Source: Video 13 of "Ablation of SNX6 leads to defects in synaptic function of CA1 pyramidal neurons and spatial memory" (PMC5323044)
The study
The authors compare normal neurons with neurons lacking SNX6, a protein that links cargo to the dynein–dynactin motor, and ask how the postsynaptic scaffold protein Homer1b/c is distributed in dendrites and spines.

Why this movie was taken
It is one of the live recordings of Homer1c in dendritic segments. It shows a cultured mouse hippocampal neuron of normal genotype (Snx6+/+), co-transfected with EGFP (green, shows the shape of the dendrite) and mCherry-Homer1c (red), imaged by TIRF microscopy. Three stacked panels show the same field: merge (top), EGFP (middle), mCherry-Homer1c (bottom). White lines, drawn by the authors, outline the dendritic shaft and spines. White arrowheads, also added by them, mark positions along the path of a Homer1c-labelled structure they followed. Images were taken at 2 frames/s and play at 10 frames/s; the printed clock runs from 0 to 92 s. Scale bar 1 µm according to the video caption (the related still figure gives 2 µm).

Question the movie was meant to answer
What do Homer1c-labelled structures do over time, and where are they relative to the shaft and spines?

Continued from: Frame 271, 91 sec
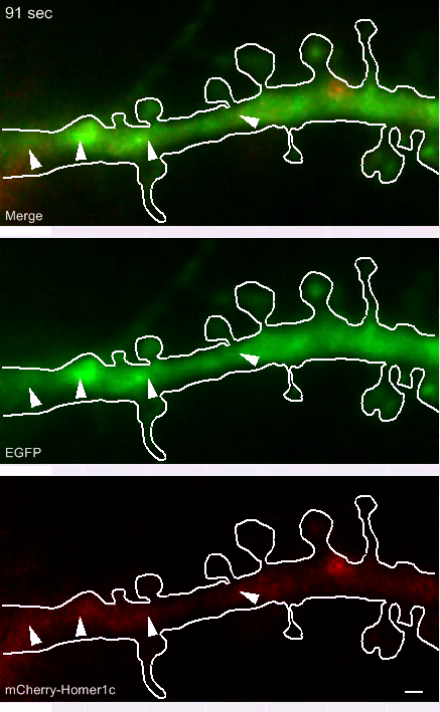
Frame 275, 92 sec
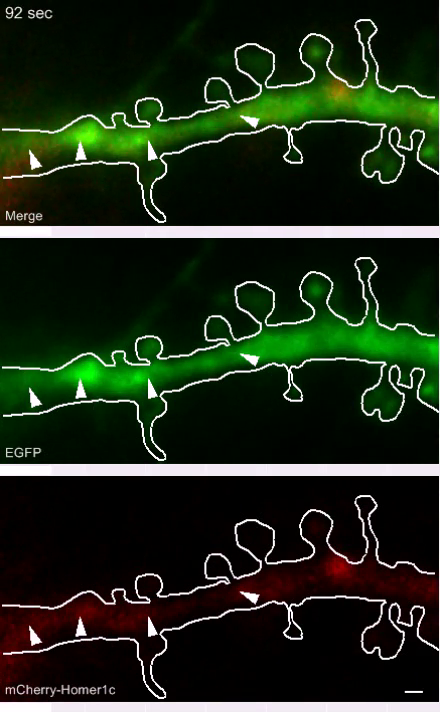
The dendrite ends the recording still in its quiet state: no Homer1c structure moves along the shaft between 91 and 92 s, and the weak Homer1c around the swelling only flickers in place. The cluster beside the bulbous spine dims slightly at its peak by 92 s without shedding a visible fragment. Its total signal hardly changes, so this fits small shifts in depth or in how its Homer1c is packed, unlike the departure at 32-34 s, when a patch could be seen moving off.

That spine's head keeps its EGFP and only a trace of Homer1c, so the last second adds no sign of delivery. The lull has now lasted about 25 s, longer than any of the runs seen earlier, which supports episodic transport to and from a stationary pool. Whether more cargo would have followed is unknown.

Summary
A dendrite must supply Homer1c, a postsynaptic scaffold, to its spines through the shaft. In this normal neuron, one compact Homer1c structure appears to make a round trip in the shaft, probably carried by motors on microtubules. It ran from the first arrowhead past the swelling at about 1.5 µm/s (1 µm bar; double if 2 µm), slowed at 8-13 s by the small spine, and halted beside the large spine's neck at 14-19 s. It then moved on to a stationary Homer1c cluster beside the bulbous spine, which was brighter and wider at 25-31 s. At 32-34 s a structure left the cluster, ran back at about 2 µm/s, and parked at the stubby spine's base from 40 to 61 s. It moved off through the swelling at 62-66 s. Weaker structures moved independently: one toward the swelling at 21-28 s, one at the small spine's base at 33-34 s, and one back from the large spine at 47-51 s. From about 67 s no directed run was detected. No spine head visibly gained Homer1c.

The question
Homer1c structures run along the shaft in both directions, pause, and stop at a stationary pool and at spine bases. The runs at 2-12 s and 35-39 s are the clearest. The detected structures stay in the shaft: beside the large spine (14-19 s), at the cluster (25-31 s), and at the stubby spine's base (40-61 s). None is seen entering a spine head, and the slight signal over the stubby spine disappears when the parked structure leaves. Two structures are visible at once at 21-24, 33-34 and 47-53 s, so not every spot is the same cargo. That the structure leaving the cluster is the one that arrived is likely but unproven. Speeds follow the printed clock, which shows one new image per second; if those images were taken at the stated 2 frames/s, speeds would double and dwell times would halve. Motor identity, direction relative to the soma, soluble entry and events beyond the evanescent field remain unresolved. SNX6's role needs the knockout comparison.

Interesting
1. A mobile structure seems to stop at the stationary cluster for about 7 s and then be released. The cluster's gain matches the signal the structure carried, EGFP stays flat, and the gain disappears as a patch moves away. Confidence is high for the arrival, the gain and the departure, moderate that they are one cargo, low for physical docking. Photoconverting the structure before it arrives would test exchange.

2. The structure parks for about 21 s at the stubby spine's base and leaves no visible deposit. Tethering is likely, perhaps by actin, because dendritic lysosomes stall at actin patches near spine bases in other work (PMC6669925). Confidence is high for the stop, low for the cause. Labelled actin and microtubules, with actin disruption, would test it.

3. The cluster beside the bulbous spine persists from 0 to 92 s without visibly supplying its head. It could be a shaft synapse or a tethered reserve. Confidence is high that it stays, low about what it is. Presynaptic and PSD-95 labels, with photoactivation of the cluster, would distinguish these.

